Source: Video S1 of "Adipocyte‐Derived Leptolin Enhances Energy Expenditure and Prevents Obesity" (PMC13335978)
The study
The authors study the protein encoded by the mouse gene Tmem52, which they named leptolin. They ask whether fat cells make and release it, and use knockout, transgenic and protein-injected mice to test what it does in body weight and energy use.

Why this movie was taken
It is part of the description of where the protein sits inside cells. Live human HEK293T cells (not fat cells) were transfected with a plasmid encoding leptolin fused to EGFP, and imaged 24–36 h later by super-resolution fluorescence-assisted diffraction computational tomography (SR-FACT), which pairs fluorescence with label-free imaging. The file is one greyscale panel of 10 frames, with no labels; it is presumably the EGFP fluorescence channel, where brighter means more leptolin-EGFP, but the caption does not say so. No untransfected or EGFP-only control is shown. Frame interval, total duration and scale are not given.

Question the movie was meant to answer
How is leptolin-EGFP distributed inside living cells, and does that distribution change over time?

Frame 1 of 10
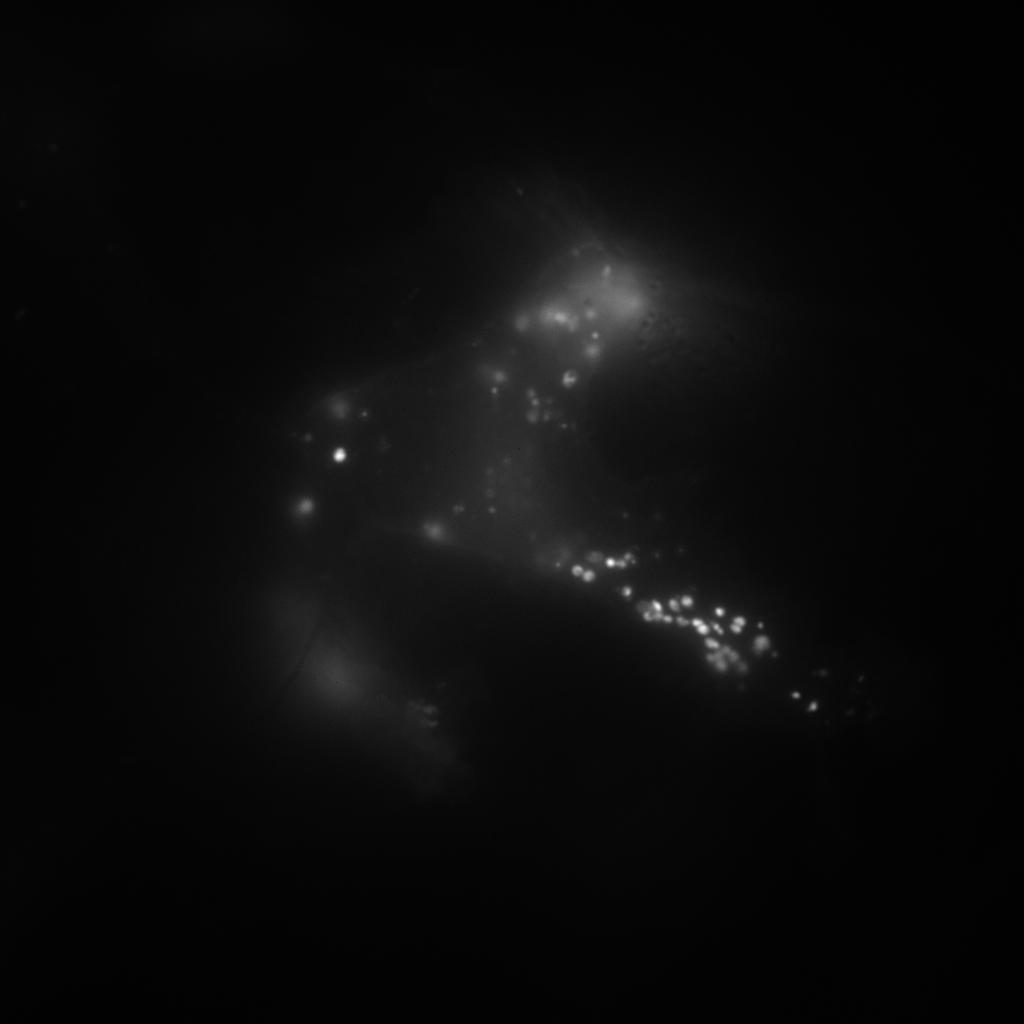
Leptolin-EGFP in this HEK293T cell is concentrated in discrete, round compartments, above a much weaker diffuse signal. If the signal is EGFP, as presumed, these are probably membrane-bound organelles carrying the fusion protein. The most crowded group fills a narrowing arm of the cell, while sparser bodies are scattered through the cell body. They vary in size and brightness. Several are resolved as discs, and one larger body has an unevenly filled interior, suggesting subcompartments or several vesicles packed together. The diffuse signal could be fusion protein in the ER or cytosol, and its brightest patches are probably thicker, out-of-focus cell regions.

Membrane and secreted proteins are normally made at the ER, pass through the Golgi and leave in carriers that motors move along microtubules; others are routed to endosomes and lysosomes. The movie asks which pattern leptolin follows and whether its compartments move. Secretory carriers fit, but so do endolysosomes or overexpression-driven accumulations, since no organelle marker is shown. EGFP dims in acid, so bright bodies are either not strongly acidic inside or carry the tag on their cytosolic face. One frame shows location only, neither transport nor release, and HEK293T cells cannot establish what adipocytes do.

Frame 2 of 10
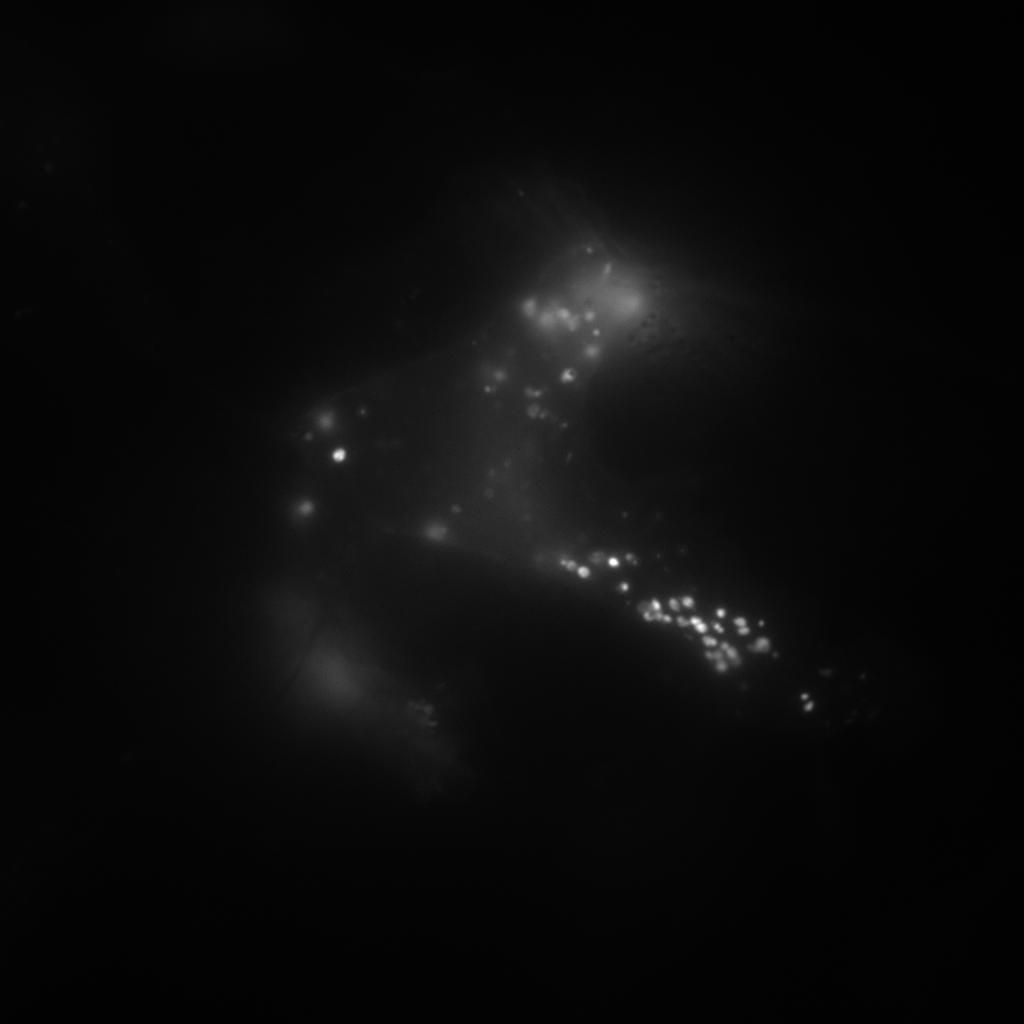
Individual leptolin-EGFP compartments shift within the cell while most of the population holds its place, so at least some are mobile rather than fixed deposits. One blurred body at the cell-body edge changes position while its bright neighbour stays almost still. Another, beside the upper cluster, moves along the upper cell edge by nearly its own width. Two small bodies in the mid-cell cluster rearrange relative to each other, and the two outermost bright bodies in the arm end up closer together without merging. Because neighbours move differently, drift of the whole cell or stage cannot explain this.

Most of the crowded arm group keeps its arrangement, perhaps because crowding or tethering limits movement, but its near end does not: two similar discs give way to one bright body with fainter ones behind it. Short motor-driven steps along microtubules or confined jostling in the cytoplasm could produce these shifts; two frames with no known interval cannot separate them. The directions are mixed, giving no sign of net export. The large body keeps its uneven interior, which supports real internal structure, while the diffuse pool is essentially unchanged.

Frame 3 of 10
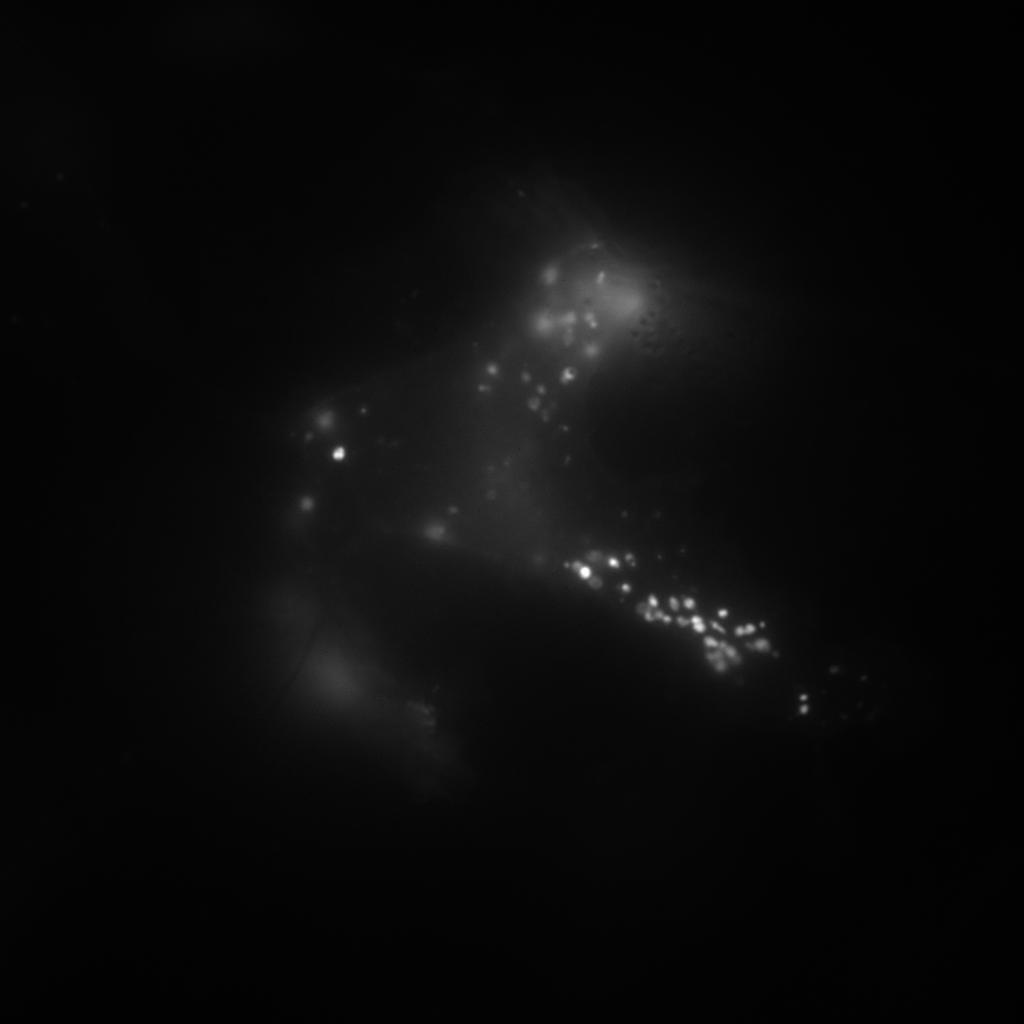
The leptolin-EGFP compartments are rearranging fastest in the upper cell, which strengthens the case for a mobile organelle population. The blurred body that had begun to move along the upper cell edge leaves the upper cluster, and a similar one appears about two body widths farther along the same line. If it is the same organelle, it has kept its heading for two intervals and sped up, as a motor-driven run on a microtubule would. Below it, a close pair separates and a hazy body sharpens, which fits movement in depth. The large uneven body between them stays put, so the mobility is selective.

At the near end of the arm group, the bright body brightens further, perhaps because another now overlaps it, and a dim disc appears beside it. This could be fission, but overlapping organelles sliding apart explain it as well. The outermost pair turns about each other without merging, perhaps tethered, while the rest of the arm changes little.

Small dark spots shift within the diffuse signal of the upper cell region, probably unlabelled organelles such as lipid droplets or vacuoles that exclude the fusion protein. No net outward flow or release is evident.

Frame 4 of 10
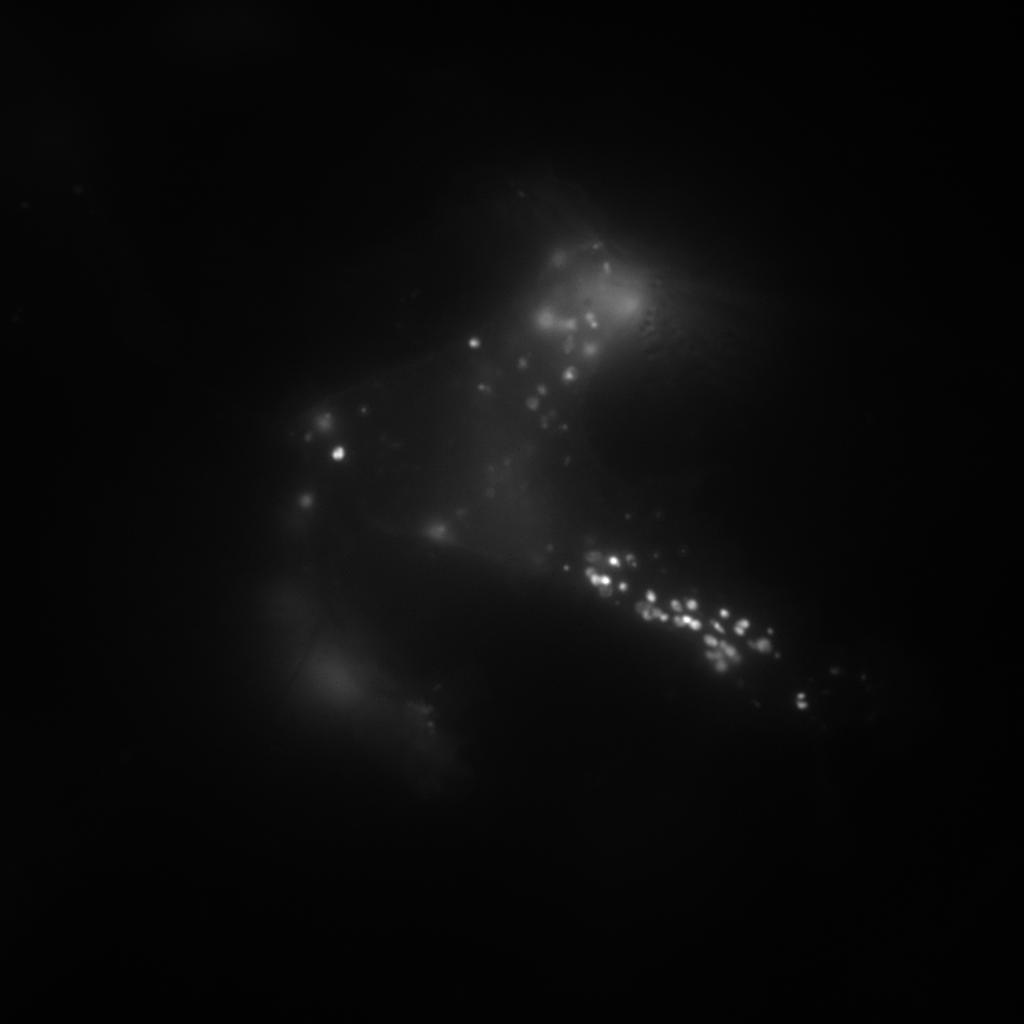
The leptolin-EGFP compartments at the near end of the arm shift as a small group, so crowding there does not prevent movement. The bright body, now resolved as two touching bodies, moves outward along the arm with the dim disc and a fainter neighbour, while a small spot and another bright body close by barely move. The disc stays against its partner, so last frame's possible fission has not gone on to separation; tethering or shared transport is more likely. Farther out, a small spot at the edge of the crowded group starts outward along the arm, one close pair turns about itself, and the outermost pair closes up until nearly touching, with no clear fusion.

In the upper cell, the blurred body takes a third step along the same line, so its directed run is sustained and now looks motor-driven. Below, one body vanishes and a sharper, brighter one appears nearer the cell edge. This may be a second run, but a faint spot already lay there and could have risen into focus. The large uneven body stays anchored. One outward group shift and one possible approach to the edge do not show secretion.

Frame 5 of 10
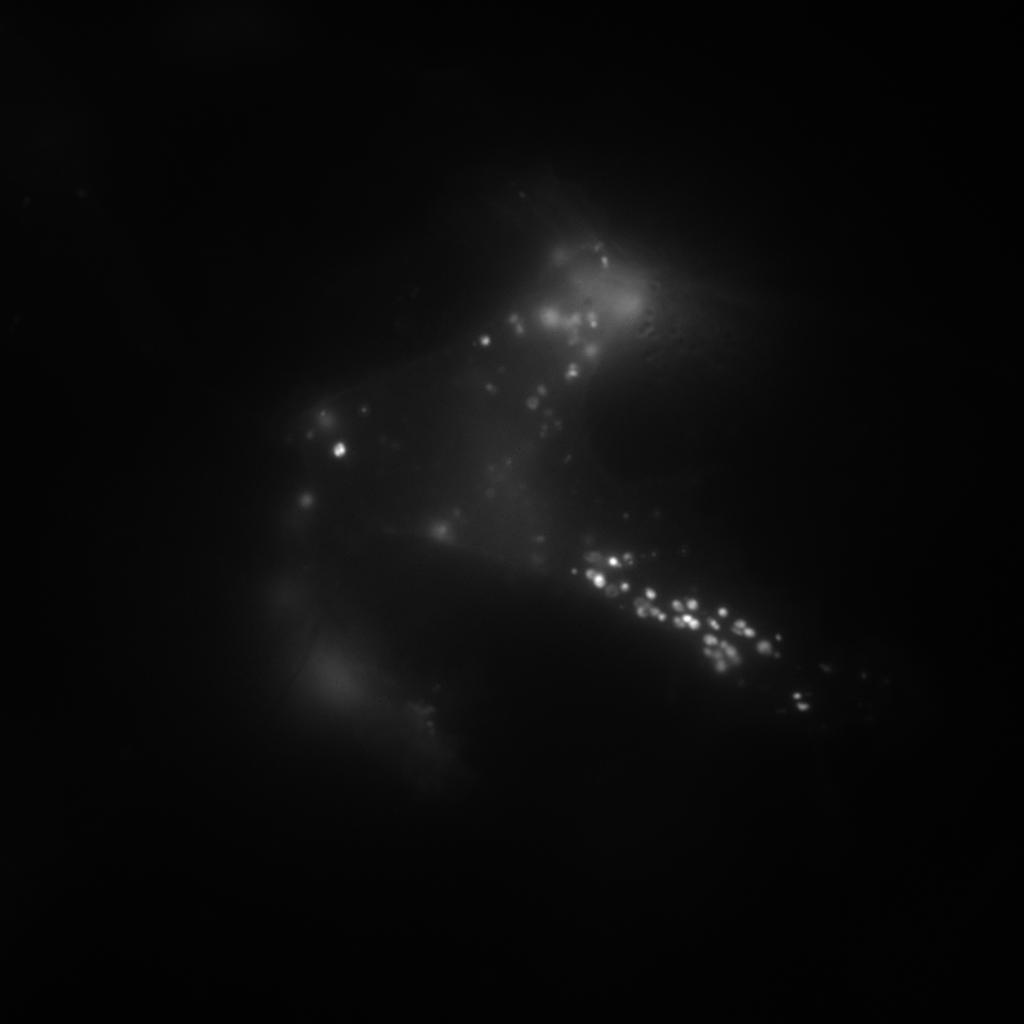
The leptolin-EGFP compartments do not share one direction: some reverse while others go on outward, which argues against one-way export. In the upper cell, the bright body near the edge now lies a short way back toward the upper cluster. The faint spot it had covered is still in its old place, so the bright body was a separate, mobile organelle and not that spot rising into focus. The hazy body between it and the mid-cell group disappears and a pair of discs appears beside the cluster; these could be the same material moved and split, or different organelles entering focus. The blurred body that ran along the edge has nearly stopped.

In the arm, the brightest near-end body moves back against its neighbour and the two form one bright shape, while the dim disc moves on outward and leaves a gap. This weakens the tethering I suggested last frame. The bright shape could be fusion, but overlap is equally likely until it separates or stays joined. Freed from glare, the disc looks faintly rimmed, a first hint of protein in a limiting membrane. Farther out, the small spot takes another equal step along the same line. The outermost pair has parted slightly, so close contact there was not fusion.

The large uneven body, still in place, resolves into several lobes, favouring clustered vesicles over a single organelle.

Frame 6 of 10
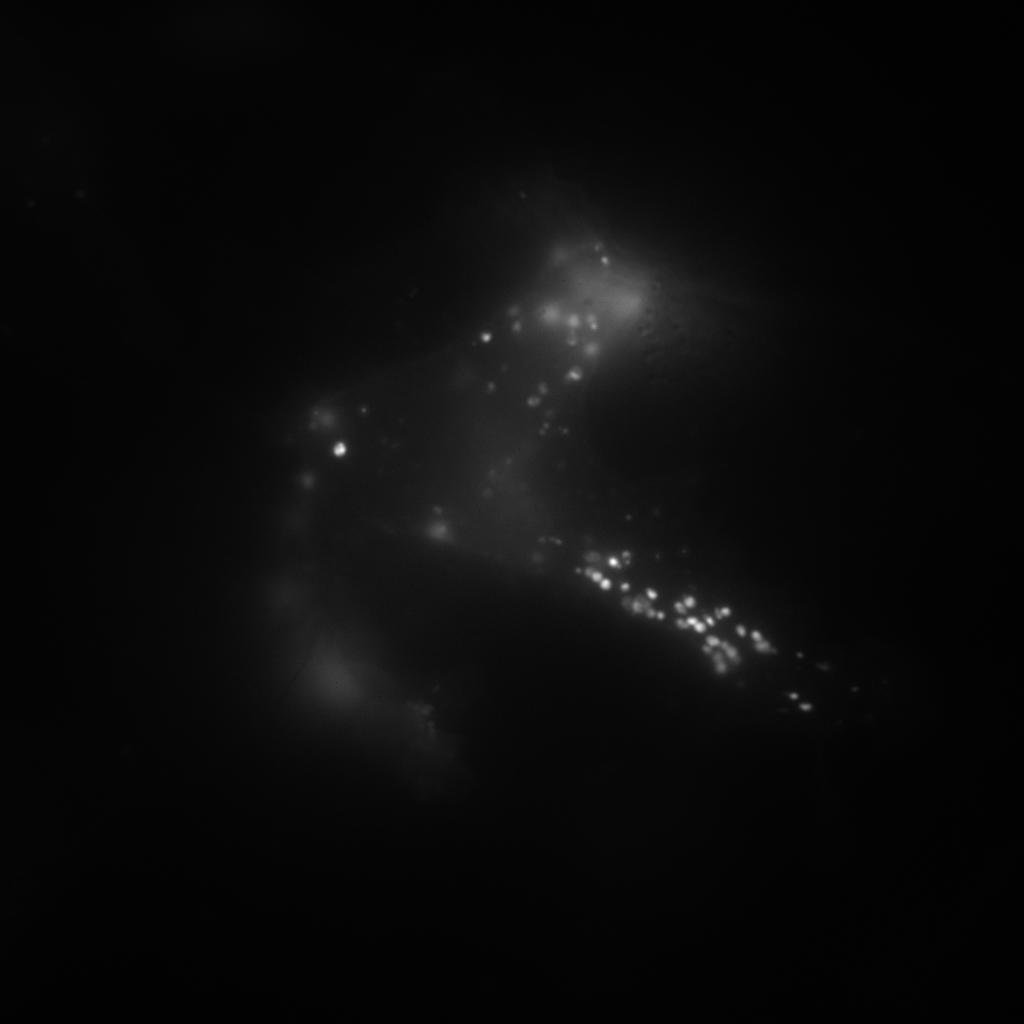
One small leptolin-EGFP spot now makes a clear outward run down the arm, the best sign yet of directed transport there. It leaves the edge of the crowded group and lies well beyond it, exactly on the line of its two previous steps but after a step nearly three times as long. If it is the same organelle, its constant heading and changing pace fit motor runs on a microtubule aligned with the arm; a narrow arm also confines motion that way.

Elsewhere in the arm, contact between compartments is mostly transient. The bright shape at the near end opens into a row of two bright bodies and a dimmer one, which makes last frame's overlap more likely than fusion. The dim disc that was moving outward is gone from its place and a similar one sits against the next cluster out, farther along its path. It has probably changed partners. A close pair spreads along the arm, one member nears an outer neighbour, and the outermost pair widens again.

In the cell body, a blurred body slides along the edge toward its bright, stationary neighbour, and the disc pair beside the upper cluster separates slightly. Mobility thus extends across the cell, still without visible release.

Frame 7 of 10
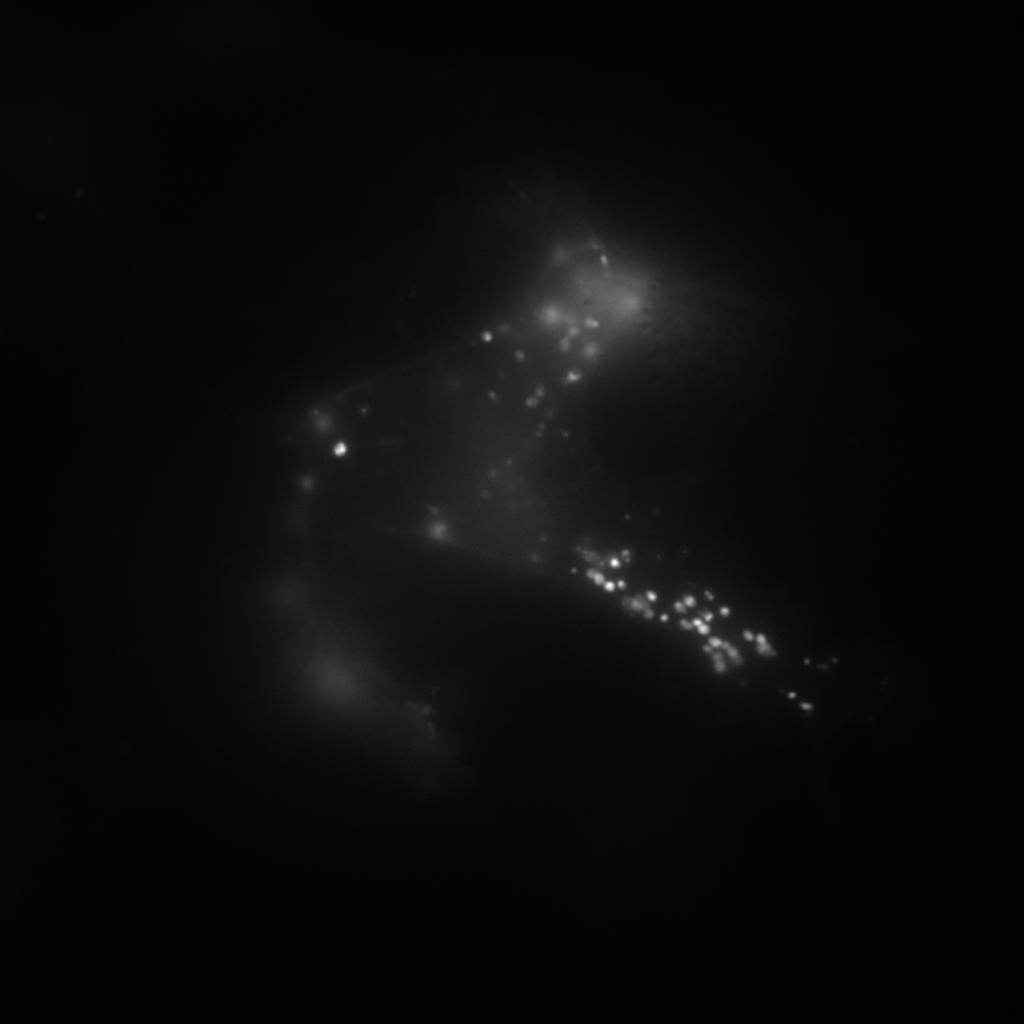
The leptolin-EGFP spot running down the arm goes outward again on the same line, so its heading has held for four intervals. That persistence is hard to get from random jostling and probably reflects motors on microtubules, although the narrow arm helps to channel it. Behind it, the body that was nearing its outer neighbour also continues outward until the two almost touch. Nearby, a dim body leaves its bright partner and one like it appears alone across the arm, so movement is not confined to the long axis. A close pair farther back separates, while a small body rejoins the row at the near end.

At the arm's base, a string of small spots disappears except for one, and a similar string appears beside the hazy disc just inside the arm, possibly carriers entering it. In the upper cell, one disc of the separating pair appears deeper in the cell body, so traffic is not uniformly outward. A very faint haze also shifts from the upper cell toward the cell-body edge, probably an out-of-focus compartment.

The upper cell border sharpens into a thin line; this may be membrane entering focus and does not show surface delivery.

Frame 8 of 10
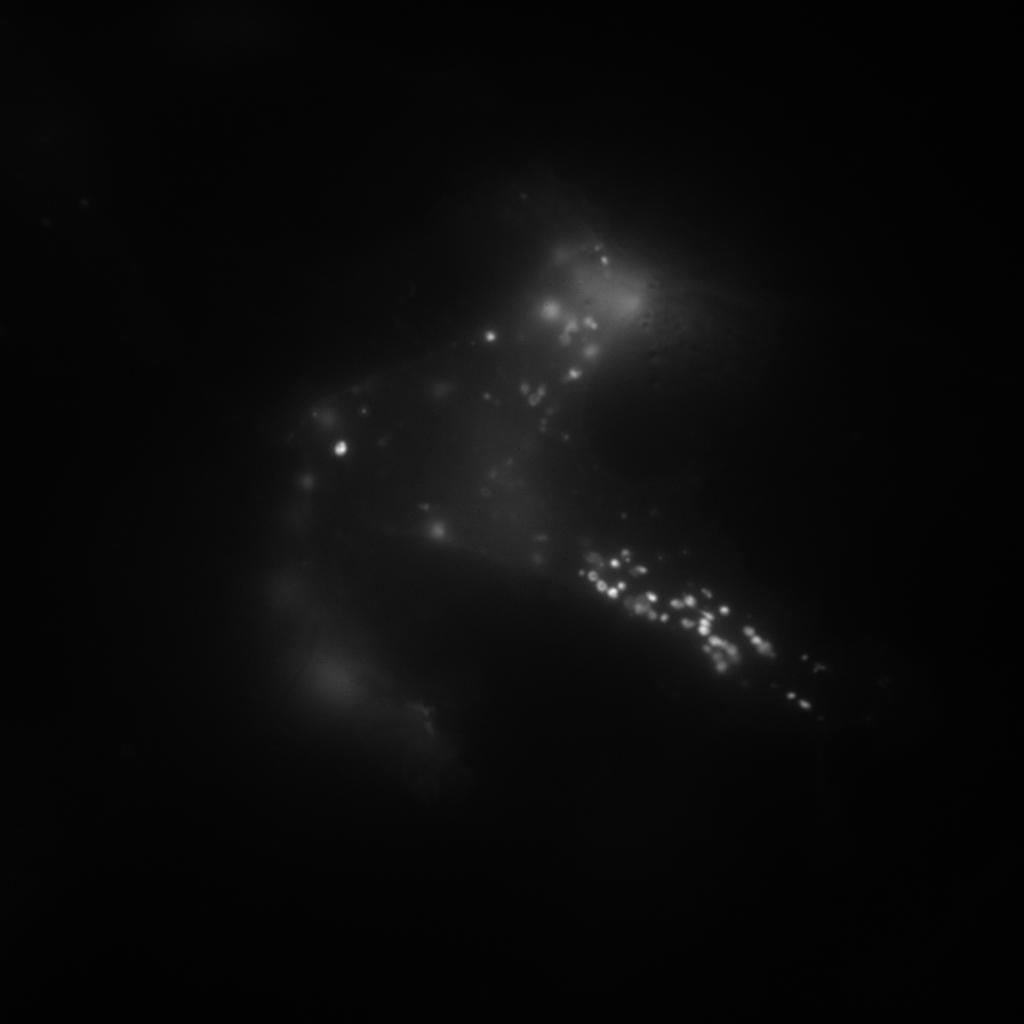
The clearest clue here concerns the compartments' make-up: in the row at the near end of the arm, one leptolin-EGFP body now shows a bright rim and dimmer centre, its neighbour shows this more weakly, and a fainter ring appears in the mid-cell group. The dim disc in the arm looked rimmed earlier, so this is not a new state of the cell. It suggests the fusion protein sits largely in the limiting membrane, as a membrane protein would. Quenching in an acidic lumen or a focus shift could give the same look. The row also loosens, so its members were touching rather than fusing.

In the upper cell, the disc that had moved deeper leaves its place and a similar one sits against the mid-cell pair. If it is the same organelle, it has kept an inward heading, which fits motor-driven transport. The faint haze takes another step of similar length toward the cell-body edge and begins to sharpen, so it too seems to be on a directed run. In the arm, the spot that ran outward steps slightly back, ending its run. A bright body with a dim companion appears where there was none, while the string of small spots nearby fades; its source is unknown. The outermost pair barely moves.

